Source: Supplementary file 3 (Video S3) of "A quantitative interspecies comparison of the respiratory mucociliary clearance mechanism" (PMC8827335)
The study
The authors use high-speed reflection microscopy on freshly excised, unwashed tracheas from cow, pig, sheep, rabbit, turkey and ostrich, measuring ciliary beat frequency, the metachronal wave field and mucus transport together.

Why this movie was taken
It is one of four example recordings; the label in the frames says sheep. The sample is from the anterior wall of the central trachea, mounted with the cranial end up, in a humid chamber at 30 °C. There is no stain: grey levels come from light reflected at the air-mucus surface, so they report its shape, and individual cilia are not seen. Puffball spores (about 3.5 µm) were blown onto the mucus as tracers; other debris may also be present. Single panel, dynamically filtered and slightly contrast enhanced. Most recordings were made at 500 frames per second with a field of about 456 × 456 µm; the rate for this file is not stated. An elapsed-time clock starts at 0.000 s. Scale bar 100 µm.

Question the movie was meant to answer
Do the mucus surface and the particles on it move, and if so, in what pattern, direction and relation to each other?

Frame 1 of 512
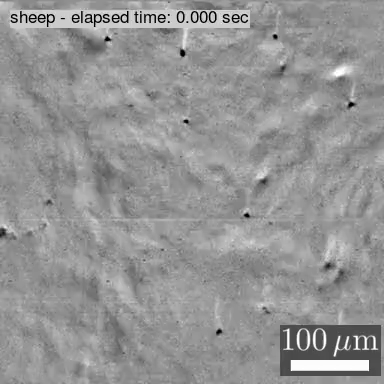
The sheep trachea is lined by ciliated cells, interspersed with secretory cells, that carry a mucus layer over a thin, watery periciliary layer. In mammalian airways generally, each cilium makes a fast power stroke with its tip engaging the mucus, then recovers bent low in the fluid. Neighbouring cilia beat slightly out of phase, giving metachronal waves, and the net push carries trapped particles toward the larynx, cranially here. Because this tissue is freshly excised and unwashed, the cilia still work against their native mucus load. The recording asks whether the ripples they impose on the air-mucus surface travel, and how that relates to the drift of the tracers.

At time zero the mucus forms a continuous but uneven sheet. Its relief is patchy, with soft oblique bands whose orientation differs between regions, and finer parallel ridges on one flank. These may be metachronal undulations, but static mucus folds could look similar in one frame. Compact dark particles, probably spores with some debris, sit scattered on the sheet. Several have a pale streak on their cranial side, probably a ghost of their path left by the dynamic filter, which hints at transport along the tracheal axis. Beating, direction and speed need later frames.

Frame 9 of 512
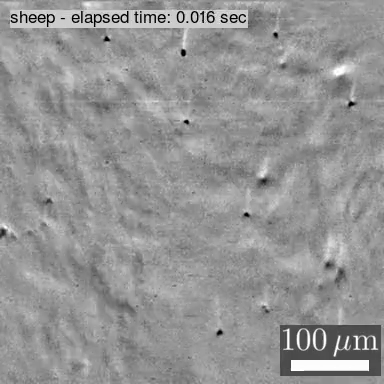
The mucus surface is being reshaped from below while its cargo stays almost in place. In 16 ms, the oblique troughs and ridges over the left half of the field shift, steepen and fade, and a new narrow trough sharpens farther caudally. That answers the doubt about the first frame: much of this relief is live undulation, not fixed folds. The ciliated cells are probably passing through part of a beat, since a cycle at this temperature generally takes several times longer than this interval. Neighbouring patches change differently, as expected if the metachronal field is broken into local domains, but I can't yet assign a direction of wave travel.

The particles shift by only a micron or two, some cranially and others slightly caudally. This is probably mostly local rocking as the mucus deforms, so net transport is not yet shown. Surface deformation and bulk mucus movement therefore seem to run on separate timescales, with the cranial drift, if present, accumulating over many beats.

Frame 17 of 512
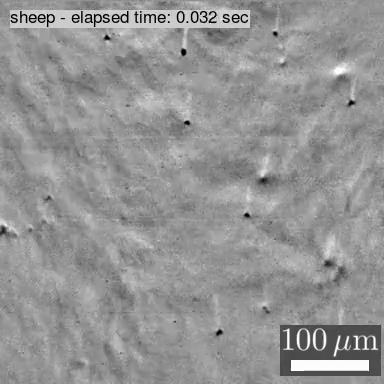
The ciliated cells keep driving the mucus surface, and the response now looks regionally distinct. On the left flank, oblique ridges and troughs re-form as longer, roughly parallel bands, while the sharp caudal trough I described at 16 ms broadens and largely fades. Nearer the midline, a broad shallow trough strengthens beside a particle. Such short-lived relief fits patches of cilia beating in different phases or orientations beneath the gel. Over this interval the flank relief shifts mainly cranially, several microns within a few milliseconds, which is the first hint of a travelling wave, though the bands change shape too much for one short interval to settle it.

The cargo responds unevenly too: particles on the left flank and toward the cranial edge move roughly 1 to 3.5 µm cranially, whereas two near the midline slip about 1 µm caudally and others hardly move. A rigid sheet could not do this, so the mucus is probably stretching and shearing locally. The larger cranial steps could be the start of transport or part of an oscillation; a full beat cycle is needed to tell.

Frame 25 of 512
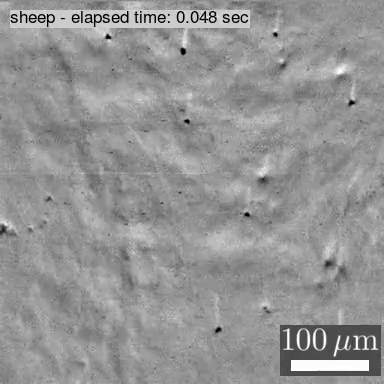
The ciliated epithelium reverses part of the motion it gave the mucus over the last interval, which favours oscillation for many of those small particle steps. Particles near the midline now shift about 0.5 to 2 µm cranially, while one on the left flank and one near the cranial edge slip back caudally by about 1 µm. The caudal-most spore advances about 3.5 µm cranially, so steps remain uneven, probably because local beat phases and gel strain differ.

Over the same 16 ms, the left-flank mucus gathers its short oblique ridges into longer, steep troughs, and the midline trough that had strengthened fades as a broad crest rises caudal to it. Across the field the relief now runs obliquely on the flanks and more transversely between them, suggesting that neighbouring ciliary patches differ in wave orientation. The flank bands again shift cranially, now also toward the midline, roughly across their own length, as a travelling phase would. Net particle transport is still unproven.

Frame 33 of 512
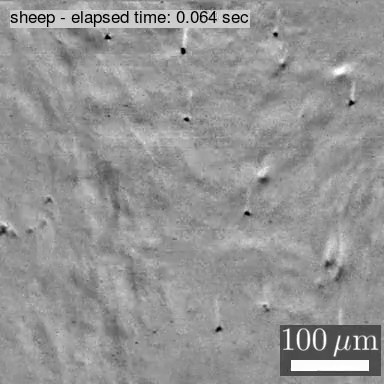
The left-flank cilia are passing a wave through the mucus: the long trough breaks up and its middle part re-forms roughly 20 µm nearer the midline while a new oblique trough appears lateral to it. Because the trough is oblique, this is an advance across its length, cranially and toward the midline. Relief elsewhere in the field also moves mainly cranially over the same 16 ms. The trough's cranial end fades almost in place, so the wave is patchy and may not be one continuous front.

The cargo does not ride along with this ripple. Most midline particles advance another 1.5 to 2.5 µm cranially, those near the cranial edge barely move, and left-flank debris slips about 1 to 1.5 µm caudally. That is probably how a metachronal wave works here: the undulation carries beat phase across the gel, while the mucus itself is pushed along by the power strokes. Several midline particles have now moved cranially over two intervals, which favours slow transport, but a full beat cycle is still needed.

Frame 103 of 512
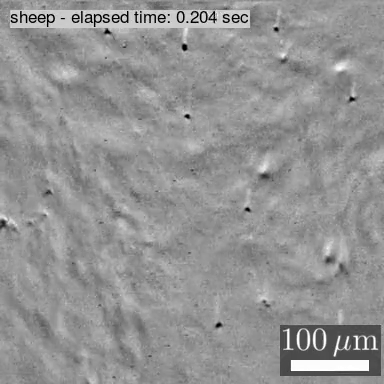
The sheep cilia are carrying the mucus and its cargo cranially. Over 140 ms every particle I can track advances, about 4 to 7 µm over most of the field and 9 to 10 µm on the left flank, with at most 1 to 2 µm of sideways drift. That is roughly 30 to 70 µm/s and settles the question of net transport. The left-flank debris's earlier caudal slip was therefore a passing swing, and part of its larger advance reflects recovery from that swing.

A crest toward the cranial left returns after about 64 ms, suggesting a beat near 16 Hz and roughly 2 to 4.5 µm of transport per cycle. The back-and-forth steps were of similar size, which explains why short intervals looked contradictory.

The relief keeps its oblique flanks and more transverse midline, so local wave domains probably persist. Left-flank troughs again advance toward the midline and cranially, while over the rest of the field the wave runs mostly cranially. The metachronal wave therefore travels broadly with the cargo but far faster, at several hundred microns per second.

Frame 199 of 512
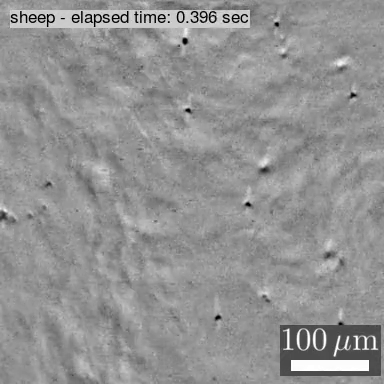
The cilia keep transporting the mucus cranially, at much the same speed as before. Over 192 ms, about three beats, the right-side particles advance about 5 to 6.5 µm, those near the midline 6 to 10 µm, and the left-flank debris 10 to 10.5 µm, with about 1 µm or less of sideways drift. That is about 26 to 55 µm/s, or 1.5 to 3.5 µm per beat. The faster left flank has now persisted through several cycles, so beat phase is not the main cause. The sheet is shearing gently, probably because ciliary drive, mucus thickness or gel stiffness differs regionally.

The left-flank relief repeats about every 64 ms, supporting a beat near 16 Hz. Within one cycle a trough shifts unevenly about 30 to 40 µm toward the midline, a crest follows, and another trough forms near the starting place. Because these bands are oblique, the phase is advancing diagonally, cranially as well as toward the midline, and elsewhere it runs more nearly cranially. It travels at roughly 300 to 600 µm/s, about ten times faster than the cargo. This strengthens the case for a metachronal wave over simple out-of-phase flicker.

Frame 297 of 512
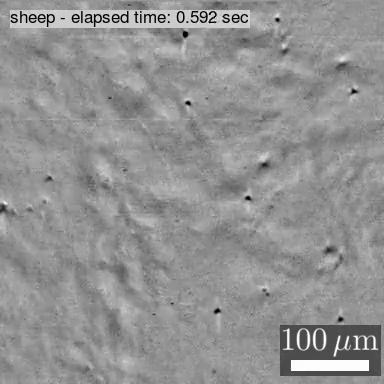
The ciliated cells go on moving the mucus cranially at nearly steady speed. Over 196 ms, about three beats, particles on the right advance roughly 5 to 6.5 µm, those near the midline 6.5 to 9.5 µm and the left-flank debris 7 to 9.5 µm, about 25 to 50 µm/s, still with little sideways drift. From end positions alone the left flank seems to lose its lead, but this debris swings strongly with each beat; averaged through the interval it still moves fastest, near 50 µm/s, and the far right slowest, below 30 µm/s. The gentle shear therefore persists, probably from uneven drive or drag. The pale streaks, mostly cranial early on, now often lie caudally, probably because the filter subtracts an average that includes each particle's other positions.

Beneath this drift, the ciliary rhythm holds. A left-flank crest appears laterally, shifts about 20 µm toward the midline, and after about 64 ms the relief resembles its starting state. That again supports a beat near 16 Hz and a wave advancing diagonally, cranially and toward the midline, though the crest changes shape as it goes.

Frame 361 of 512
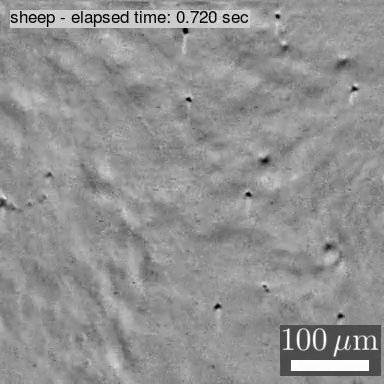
The ciliated cells keep driving the mucus cranially with no sign of slowing. Over 128 ms, about two beats, most particles advance 3 to 6 µm and the left-edge debris about 7 µm, with little sideways drift, so transport holds at roughly 26 to 56 µm/s, or 1.5 to 3.5 µm per beat. The left-edge debris and the caudal-most midline particle are among the leaders, and the far right still lags, so the same gentle shear persists.

The rhythm also holds: a left-flank crest returns to nearly the same place after each 64 ms, though the surrounding relief only partly matches. Within the last cycle the brightest part of this crest moves unevenly, shifting some 40 to 50 µm toward the midline and somewhat caudally in about 24 ms, then lingering and shrinking. The caudal part of that shift runs along the crest's own length. Measured across the crest, the phase still advances cranially and toward the midline, with the cargo rather than against it. The stall suggests neighbouring ciliary patches are only loosely coordinated.

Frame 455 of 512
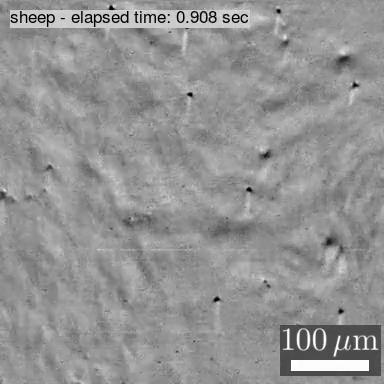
The cilia are still carrying mucus cranially without visible fatigue. Over 188 ms, about three beats, particles advance roughly 4.5 to 10 µm, or 25 to 53 µm/s and 1.5 to 3.5 µm per beat. Many tracers, mainly over the centre and cranial right, also drift 1 to 2 µm to the right, whereas the caudal-most midline spore drifts about 1 µm to the left. The left-flank debris and that spore still lead, while the far right remains slowest. This stable shear probably reflects lasting regional differences in drive or drag.

The beat stays near 16 Hz. Within the last cycle a left-flank trough forms laterally, nearly stalls for 16 to 24 ms, then shifts toward the midline, returning after 64 ms to where a trough lay one beat earlier. Measured across its length it moves about 20 µm, cranially and toward the midline, so the wave keeps travelling broadly with the cargo. The transverse midline trough instead fades and returns almost in place. It seems to mark a small patch that pulses rather than passing the wave on, so neighbouring ciliary patches probably share a rhythm without forming one continuous wave.

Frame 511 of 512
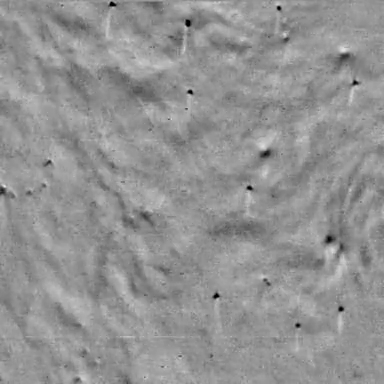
The sheep cilia finish the recording still pushing mucus cranially at an unchanged pace. Over 112 ms, nearly two beats, tracked particles advance about 2 to 6.5 µm, or 20 to 57 µm/s, the spread reflecting where each is caught in its beat. The left-flank debris and the caudal-most midline spore of earlier notes again lead, so the gentle shear has lasted through many beats.

Two patterns of ciliary coordination now appear side by side. At one site toward the cranial left, a trough fades and re-forms almost in place 64 ms later, and the midline trough also fades and returns near its old site, suggesting local pulsing in small patches. Beside the left-flank debris, another trough first deepens nearly in place, then breaks up and reappears some 20 µm toward the midline. There, as over most of the field, phase advances cranially, on this flank obliquely toward the midline, though the break shows the wave is not one unbroken front. Loosely coordinated patches can evidently sustain steady, cranially aligned transport, probably because the power strokes share an orientation and the cohesive mucus averages their pushes.

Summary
Cilia of the sheep trachea drive native mucus on two timescales: they make its surface undulate with each beat while moving the whole layer slowly toward the cranial end. Within the first 48 ms the relief re-forms repeatedly and particles step back and forth by a few microns. By 0.204 s the oscillation averages out and every tracked particle has advanced. By 1.020 s tracers followed throughout have moved about 28 to 54 µm cranially, fastest on the left of the field and slowest on the far right, with no visible slowing.

The kymograph shows this as a steady cranial slope beside a repeating ripple, about 62 ms apart late in the movie, supporting a beat near 16 Hz and roughly 1.5 to 3.5 µm of transport per beat. The beat is slightly faster on the left (16.5 to 17 Hz) than in the centre and right (about 15.5 Hz). The metachronal wave runs cranially over nearly the whole field, tilted toward the centre on the left, at several hundred µm/s. A few small patches pulse almost in place. Patches therefore seem loosely coordinated yet jointly move a cohesive, gently shearing gel. "Midline" in my notes meant the field centre, not an anatomical midline.

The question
Yes, both move. Transport is clear: comparing frames 1, 103, 361 and 511, all trackable particles move cranially at about 26 to 53 µm/s. The surface also clearly moves, re-forming between frames 1 and 25 and repeating about every 64 ms.

The two are linked but distinct. Particles rock as the mucus undulates, and the wave travels in broadly the same direction as the cargo but roughly ten times faster, about 430 µm/s cranially with a smaller rightward component. Other work on mammalian tracheas likewise reports waves aligned with transport and 4 to 8 times faster (PMC12929315). Crests break, stall and change shape within a beat, so the exact speed is uncertain and the field is not one continuous wave.

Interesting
First, the relief forms a lasting chevron: oblique bands on both sides meet transverse ones centrally, along the transport axis (frames 25 and 511). The wave follows it, heading about 50° right of cranial on the left flank and nearly cranially in the centre. Ciliary orientation or phase may vary between neighbouring patches. I am confident of the pattern, less of its cause. Local phase maps followed by basal-foot imaging on the same sample could test it.

Second, the sheet deforms as it travels. Two caudal particles about 65 µm apart differ by some 10 µm in advance. Several cranial and central tracers accumulate 4 to 5 µm of rightward drift, while the caudal-most spore drifts about 3.5 µm leftward. I am fairly sure of this strain; uneven drive or mucus thickness could cause it. Dense tracers, thickness maps and repeats with a uniform mucus simulant would separate these.

Third, the kymograph shows strong rippling caudal to a raised mucus feature and little cranial to it, and the rocking of a nearby tracer grows, then weakens late. The cranially running wave may die out at a weakly beating patch or under damping mucus, and slightly different local beat rates could make the rocking wax and wane. Filtering could contribute. I am unsure; unfiltered data and imaging cilia after mucus removal would help.

